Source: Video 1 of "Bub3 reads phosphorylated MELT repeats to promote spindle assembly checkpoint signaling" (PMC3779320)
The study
The authors examine how the checkpoint proteins Bub3 and Bub1 interact with the kinetochore protein Spc105/Knl1, using purified proteins, a crystal structure and live Saccharomyces cerevisiae cells carrying normal or mutated Bub3.

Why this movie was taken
It is the wild-type Bub3 reference for comparison with a Bub3 mutant. The cells lack their own BUB3 gene and instead express wild-type Bub3 fused to three copies of mCherry, inserted at the TRP1 locus. They also express Mtw1-GFP, a subunit of the MIS12 kinetochore complex, used as the kinetochore marker. The cells are unsynchronized, with no checkpoint-activating drug mentioned, and grow in a microfluidic chamber at 30°C. Wide-field fluorescence microscopy, 60x objective. Left panel: Mtw1-GFP; right panel: Bub3-mCherry, same field, both in grey. Cell outlines are also visible; the paper does not say how they were imaged. The printed clock runs from 0 to 180 min over 37 frames, so about 5 min per frame if evenly spaced. No scale bar.

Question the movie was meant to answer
Where is wild-type Bub3 in the cell relative to Mtw1, and does its distribution change as cells grow and divide?

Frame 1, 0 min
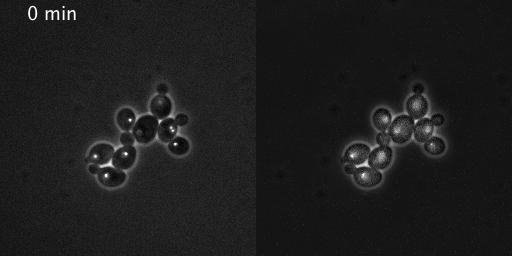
These budding yeast cells are dividing without synchrony, so the colony samples several cell-cycle stages at once: some cells carry small buds, while others show none. Each cell has 16 chromosomes, each attached through its kinetochore to a single microtubule in a nucleus that stays closed through mitosis. Because the kinetochores cluster near the spindle poles, Mtw1-GFP merges them into one or two dots per cell. Bub3 works with Bub1 in the spindle assembly checkpoint. In other work, Mps1 phosphorylates MELT motifs on Spc105 at unattached kinetochores, Bub1–Bub3 docks there, and the resulting signal delays anaphase. With no drug mentioned, any recruitment here should reflect normal attachment, and the movie asks when in the cycle it occurs.

At the start, most of the visible Bub3 forms a soft haze in one region of the larger cells, probably the nucleus, implying a largely unbound pool. The two neighbouring cells with small buds at one end of the colony add a compact Bub3 focus at about the position of their Mtw1 dot, and the unbudded cell at the opposite end has a fainter one. This suggests kinetochore binding early in the cycle, perhaps as replicated kinetochores re-attach. Other cells have a clear Mtw1 dot but little concentrated Bub3, so having kinetochores is not enough to gather it. Wide-field focus could hide weak foci.

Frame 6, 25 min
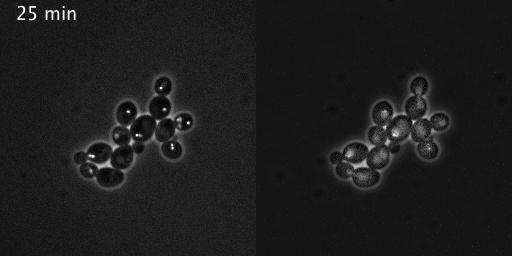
Several cells pass from metaphase into anaphase here, and where the sequence can be followed, Bub3 leaves kinetochores before they separate fully. In the top cell and in the cell beside the new bud, Mtw1 forms a close pair in the mother by 10–15 min, as expected of sister kinetochores pulled toward opposite poles. By 20 min Mtw1 has entered each bud, so segregation takes about one 5 min step. The right-hand budded cell does this earlier, at about 10 min.

The lowest cell links this to Bub3: its focus fades into haze by about 15 min, its Mtw1 splits by 20 min, and its bud holds Mtw1 by 25 min. This fits the early-binding reading: attachment probably allows phosphatase PP1 to reverse Mps1's MELT phosphorylation, releasing Bub1–Bub3. Its neighbour still has a Bub3 focus at 20 min as its Mtw1 starts to pair, and has lost the sharp focus by 25 min.

Meanwhile binding precedes budding elsewhere. The large central cell has a bright Bub3 focus at its Mtw1 by 5 min and keeps it through 25 min, while its bud becomes visible only at about 20 min. The lower-right cell strengthens its faint early focus by 5 min and still has no clear bud at 20 min. Where both dots dim together, as in the central cell at 10 min, focus drift rather than release explains it.

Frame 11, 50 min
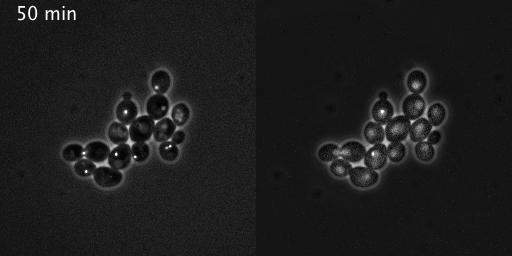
The central cell completes the Bub3 cycle seen earlier in the lowest cell. Its focus softens into haze by 30–35 min, its Mtw1 is a close pair at 35 min, and its bud holds Mtw1 by 45 min. Release again precedes segregation, consistent with bipolar attachment silencing Bub3 recruitment. In the lower-right cell release is less clean: the focus drops out at 30 min, is back at 35–40 min and fades by 45–50 min while Mtw1 stays sharp.

Two other cells start that cycle. In the upper-left cell, Bub3 condenses on Mtw1 by about 30 min, just before a bud clearly emerges, and is still there at 50 min. The cell below the centre gains a focus at 45 min with no clear bud, so binding can begin around bud emergence. Centromere replication may trigger it, but the resulting detachment reportedly lasts only 1–2 min (PMC2577889). A focus lasting 20 min more likely marks kinetochores that have not all bi-oriented.

In the far-left cell, Mtw1 stays paired without a stable bright Bub3 focus as the bud grows, suggesting metaphase kinetochores bind little Bub3. By 45–50 min its Bub3 haze stretches through the bud neck, where the Mtw1 sits, as a nucleus entering the bud would. This strengthens the nuclear reading of the haze, though full separation is not yet visible.

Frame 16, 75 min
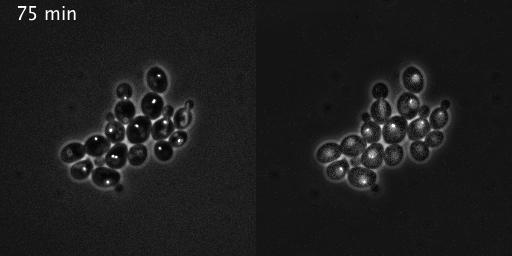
Bub3 now returns to kinetochores in mother cells that have already divided, so binding recurs each cycle. The lowest cell, whose bud received Mtw1 at 25 min, regains a Bub3 focus at Mtw1 by 55 min, before a small bud becomes clear at 70–75 min; its daughter loads only at 65 min. The cell left of centre gains one at 55 min, just before its bud protrudes. The central cell gains one at 75 min with no clear bud. Binding can therefore precede visible budding, perhaps triggered as centromeres replicate, and it persists well beyond a brief re-attachment.

Elsewhere Bub3 leaves. In the upper-left cell its focus softens by 60–65 min. At 70 min its Mtw1 has split along the mother–bud axis, and only the bud-side dot carries a small Bub3 spot, so the two sister sets can differ briefly. At 75 min the haze stretches toward the neck, as in an elongating anaphase nucleus. The far-left cell completes this step: its hourglass haze divides between 55 and 60 min, leaving a faint Bub3 pool on each side.

The far-right cell buds without a distinct Bub3 focus, though its Mtw1 is also blurred, so focus may hide one.

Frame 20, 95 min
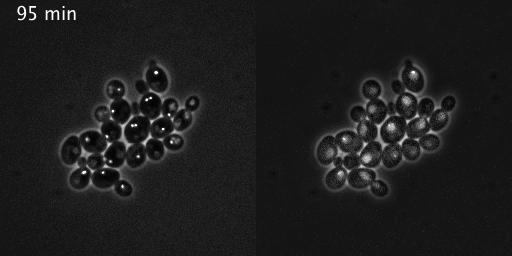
Several cells reach the end of the Bub3 cycle here, and the order mostly holds: binding, release, then segregation. The lowest cell now completes a second round. Its Bub3 focus loosens into nuclear haze by about 85–90 min, and its bud holds Mtw1 by 95 min, roughly 70 min after its previous segregation. The cell left of centre loses its focus by 80–85 min while Mtw1 is paired, then separates Mtw1 toward its bud at 90 min.

The central cell adds detail to the release step. Its Mtw1 begins to resolve into a pair at 85–90 min while Bub3 is still concentrated there, and at 95 min the Bub3 is weaker and broader but not yet plain haze. Sister kinetochores can thus start separating before Bub3 leaves, perhaps because some attachments remain incorrect or MELT dephosphorylation lags behind bi-orientation.

The top cell keeps Bub3 on Mtw1 throughout as a tiny bud emerges at about 85–90 min. In the upper-left cell the stretched nucleus has divided by 80 min, with a Bub3 pool on each side of the neck, and both cells show Mtw1 without a Bub3 focus at 95 min. The far-left mother, which divided at 55–60 min, reloads Bub3 at 95 min.

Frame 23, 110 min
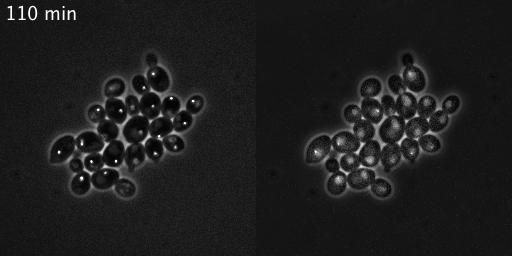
Bub3 is leaving kinetochores in some cells and gathering on them in others, as expected from an unsynchronized colony. The central cell completes the release seen starting at 95 min: its Bub3 is only broad nuclear haze by 105 min, and at 110 min Mtw1 appears in the small bud at its upper edge. The upper-central cell probably does the same, with Mtw1 now in its adjoining bud and a little Bub3 near the neck. Bub3 clearance again precedes segregation.

Two smaller neighbours below and right of centre start the cycle. Each concentrates Bub3 into a sharp point at Mtw1 by 100 min, just before its edge tapers into a tiny bud by 105–110 min. One is the central cell's daughter, born at about 45 min; its mother had reloaded at 75 min. The farthest-left cell is also a daughter, born at 55–60 min, and gains its focus at 105–110 min, after its mother at 95 min. The upper-left mother reloads at 110 min, about 30–35 min after its nucleus divided. Daughters thus load later than their mothers, as expected if smaller daughters spend longer in G1 (PMC2756959). In one small cell the focus disappears at 110 min, but its Mtw1 blurs too, so this may be focus drift rather than release.

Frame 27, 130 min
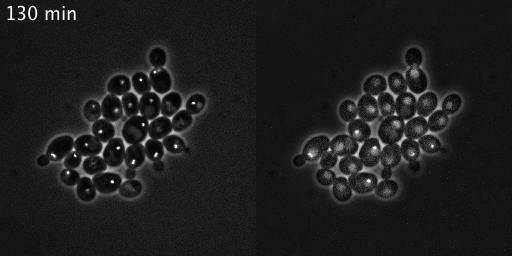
Bub3 loading and release now repeat on schedule in mothers followed through more than one cycle. The large lowest mother concentrates Bub3 at Mtw1 again at 125 min, about 30 min after its 95 min segregation. That matches its earlier delay, and it still has no clear bud. The cell left of centre reloads at 125 min, about 35 min after dividing. The lower-right cell has a focus by 115 min, before its tiny bud appears at about 125 min.

The small budded cell below centre shows the release clearly. Its focus returns at 115 min, so the loss at 110 min was focus drift. At 130 min Bub3 is diffuse while Mtw1 stays bright and elongated, so this loss probably reflects true unbinding as sisters bi-orient.

In the lowest-left cell, Mtw1 is stretched within the mother at 120 min and has reached the bud by 125 min, without a Bub3 focus. The top cell's diffuse Bub3 approaches the neck by 130 min, with Mtw1 nearby, probably as its nucleus prepares to enter the bud.

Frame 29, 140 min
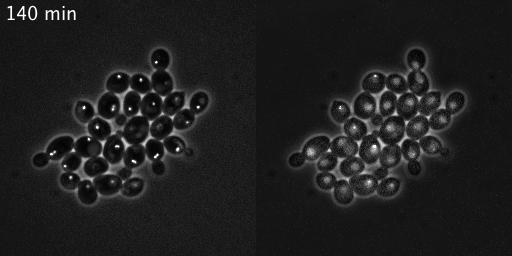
Bub3's cycle reaches anaphase in the top cell. Its diffuse Bub3 lies against the neck through 135 min, and by 140 min Mtw1 is in the bud with Bub3 haze on both sides of the neck. This supports the earlier reading of a nucleus about to enter the bud, with segregation again taking about one 5 min step.

Two lower-right cells lose Bub3 signal. In one with a tiny bud, the focus weakens at 135 min and is absent at 140 min while Mtw1 stays bright. That looks like unbinding, but a single frame cannot show that it lasts. Its neighbour's focus softens as Mtw1 elongates. In the small budded cell below centre, Mtw1 is a clear pair from 135 min with Bub3 still diffuse: bi-oriented sisters can apparently wait in metaphase without visible Bub3.

Loading starts elsewhere. A small cell at the colony's left edge gains Bub3 at 135 min, just before its edge tapers into a bud. The daughter of the upper-left mother gains a focus at 140 min, about 60 min after birth and 30 min later than its mother reloaded. The lowest mother's focus weakens, but its Mtw1 blurs too, so release is uncertain.

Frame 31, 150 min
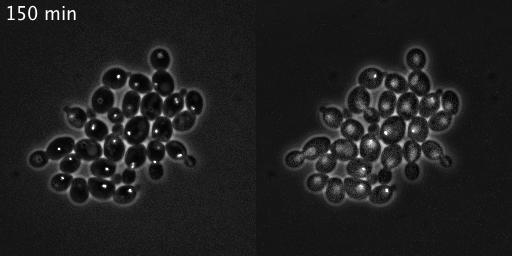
Bub3 loads in some cells and accompanies segregating nuclei in others, keeping the same order. The central cell regains a Bub3 focus at its Mtw1 by 145 min, about 35 min after segregating and still without a clear new bud, matching the delay in other mothers. Its right-hand neighbour also loads by 145 min. The uppermost-left cell keeps the focus it gained at 140 min, and a tiny bud follows by 150 min.

Anaphase is clearest in the cell below it, whose diffuse Bub3 reaches the neck and then extends into the bud by 150 min, where Mtw1 now sits. The far-left cell places Mtw1 in its bud by 145 min, and Bub3 haze lies on both sides of the neck by 150 min. Neither shows a sharp kinetochore focus, so bound Bub3 has probably gone while the nuclear pool is shared out.

Release can be interrupted. The lower-right cell that lacked a focus at 140 min shows one again at 145 min, and by 150 min Bub3 is diffuse as Mtw1 elongates. Bub3 may rebind while the last sisters bi-orient, although a small focus offset could also hide it for one frame. The lowest mother's weakening at 140 min was probably focus drift, since Bub3 and Mtw1 both sharpen again at 150 min.

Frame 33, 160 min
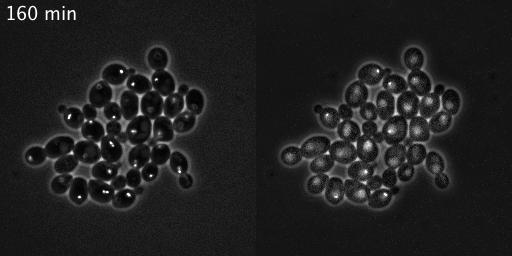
Kinetochores are separating in several cells where Bub3 is already diffuse. In the budded cell left of the central mother, Mtw1 is a close pair at 155 min, and by 160 min one bright dot has reached the bud neck, with a fainter one left behind in the mother. Cohesin cleavage probably frees the sisters here. Below and right of centre, the Mtw1 that sat at the neck at 150 min is inside the bud by 155 min, and Bub3 haze remains in mother and bud.

The lowest mother now approaches that stage: its Mtw1 resolves into a pair by 160 min as its Bub3 focus spreads into haze, probably as bi-orientation completes. The larger cell below and left of centre also has paired Mtw1 but retains concentrated Bub3, so separation and release again need not coincide.

Bub3 stays on Mtw1 in the upper-left cell and the lowest-right cell as their small buds enlarge, so binding outlasts bud emergence. The bottom-left cell shows matching foci at 160 min, but its Mtw1 was blurred before, so new loading is uncertain.

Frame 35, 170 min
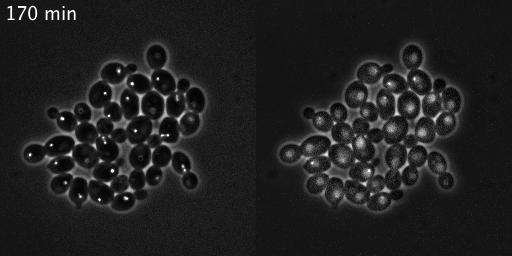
A wave of Bub3 release and two segregations dominate this interval. The lowest mother enters anaphase: its diffuse Bub3 stretches toward the neck at 165 min, with Mtw1 at both ends, and splits into separate mother and bud pools by 170 min. The nucleus thus elongates and partitions within about 10 min of release. The larger cell left of centre probably follows, its Bub3 haze shifting to the bud-side end as Mtw1 separates.

The central cell, the upper-left cell and the small-budded cell on the left lose their Bub3 foci by 165–170 min while Mtw1 is still distinct, as does the lowest-right cell. Loss of bound Bub3, probably through MELT dephosphorylation, fits better than focus drift. The central cell's right-hand neighbour is further along, with paired Mtw1 aligned toward its bud and only diffuse Bub3.

The bottom-left cell's Bub3 focus lasted through 165 min and a tiny bud follows, so its 160 min loading was probably real. Another left-edge cell gains a focus by 170 min as its edge tapers.

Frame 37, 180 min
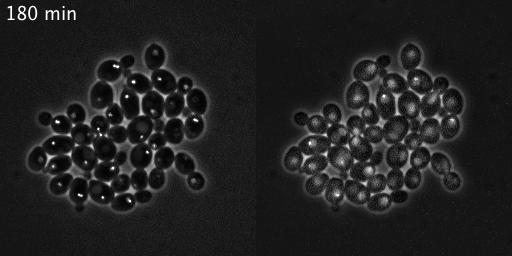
Bub3 again follows kinetochores through both ends of the cycle. The larger cell left of centre confirms the anaphase inferred at 170 min: its nuclear Bub3 reaches the neck by 175 min and forms a pool on each side by 180 min, with Mtw1 now in the bud. The central cell's right-hand neighbour has Mtw1 in its bud by 175 min, followed by Bub3 haze there. In a budded cell at the upper right, Bub3 haze stretches toward the neck between 175 and 180 min as Mtw1 appears in the bud, so spindle elongation probably draws the nucleus through within one frame.

Below centre, a small-budded cell loosens its Bub3 focus into bright haze by 180 min while Mtw1 remains distinct, probably releasing Bub1–Bub3 as attachments mature. Meanwhile, an elongated upper cell and a left-side cell gain foci by 175 min, still without clear buds. The uppermost-left cell keeps paired Mtw1 with only diffuse Bub3, as expected in metaphase.

Wild-type Bub3 thus binds kinetochores transiently in each unperturbed cycle.

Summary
Budding yeast load Bub3 onto kinetochores early in each cycle and clear it before or during chromosome segregation. Between these phases, most visible Bub3 is a diffuse pool, probably nuclear. At 0 min, two small-budded cells and one unbudded cell show a Bub3 focus at Mtw1 while others have Mtw1 alone. Loading recurs around bud emergence, often before a bud is visible (central cell by 5, 75 and 145 min), and lasts about 20 min or more in several cells, until kinetochores have probably bi-oriented. The focus then softens into haze, Mtw1 resolves into a pair, and one set reaches the bud, usually within one 5 min step. Diffuse Bub3 follows through the neck and splits between mother and bud (far-left cell, 55–60 min; upper-left cell, 75–80 min; lowest mother, 165–170 min). The lowest mother segregates at about 25, 95 and 170 min, so its cycle lasts roughly 70–75 min. In other work, Mps1 phosphorylates Spc105 MELT motifs to recruit Bub1–Bub3 (PMC8184001), and PP1-mediated dephosphorylation prevents rebinding (PMC7292645); those enzymes probably drive the switch, but the movie does not show them.

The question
Wild-type Bub3 does change its distribution with the cell cycle. It concentrates at Mtw1 around bud emergence, then disperses and is shared between mother and bud at anaphase. Foci matching Mtw1 appear in the lowest mother at 75 and 130 min; release is clear at 160–165 min and partition at 170 min. At 130 min, a small-budded cell has bright Mtw1 but only diffuse Bub3, so the two do not always coincide. The companion mutant Bub3 movie has equally bright Mtw1 dots without comparable Bub3 foci, so the foci here are not Mtw1 light leaking into the Bub3 channel. The movie answers the question clearly for this broad pattern, but only partly for exact timing and the nuclear location: sampling is 5 min, focus drifts, and there is no nuclear marker. It does not show the mechanism.

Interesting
1. Bub3 often loads before a bud is visible (central cell by 5 and 75 min; lowest mother at 55 min). Centromere replication may trigger loading, but the detachment it causes reportedly lasts only 1–2 min (PMC2577889), so a longer focus more likely marks kinetochores that have not all bi-oriented. I am fairly confident of the order, less of the cause. Image with replication and spindle-pole markers after G1 release, and block replication by depleting Cdc6.

2. Bub3 release and sister separation are loosely coupled. The central cell keeps Bub3 while Mtw1 pairs (85–90 min), the upper-left cell keeps a spot on only one separated Mtw1 dot (70 min), and the lower-right cell loses its focus at 140 min, shows it again at 145 min and loses it by 150 min. Yet a small-budded cell keeps paired Mtw1 without a focus (135–140 min). A few unattached kinetochores, or continued Mps1 activity after bi-orientation (PMC7292645), could explain this; focus offset could explain single-frame gaps. Confidence is moderate. Use faster z-stacks with PP1-binding mutants of Spc105.

3. Mothers reload Bub3 about 30–40 min after segregating, and their daughters load later in all four pairs compared: 55 and 65 min (lowest), 75 and 95–100 min (central), 95 and 105–110 min (far-left), 110 and 140 min (upper-left). Longer daughter G1 (PMC2756959) probably sets this, which would make loading follow cell-cycle entry rather than time since division. Confidence is moderate, with few pairs. Track lineages with Whi5 and cell volume, and alter Cln3 dosage.

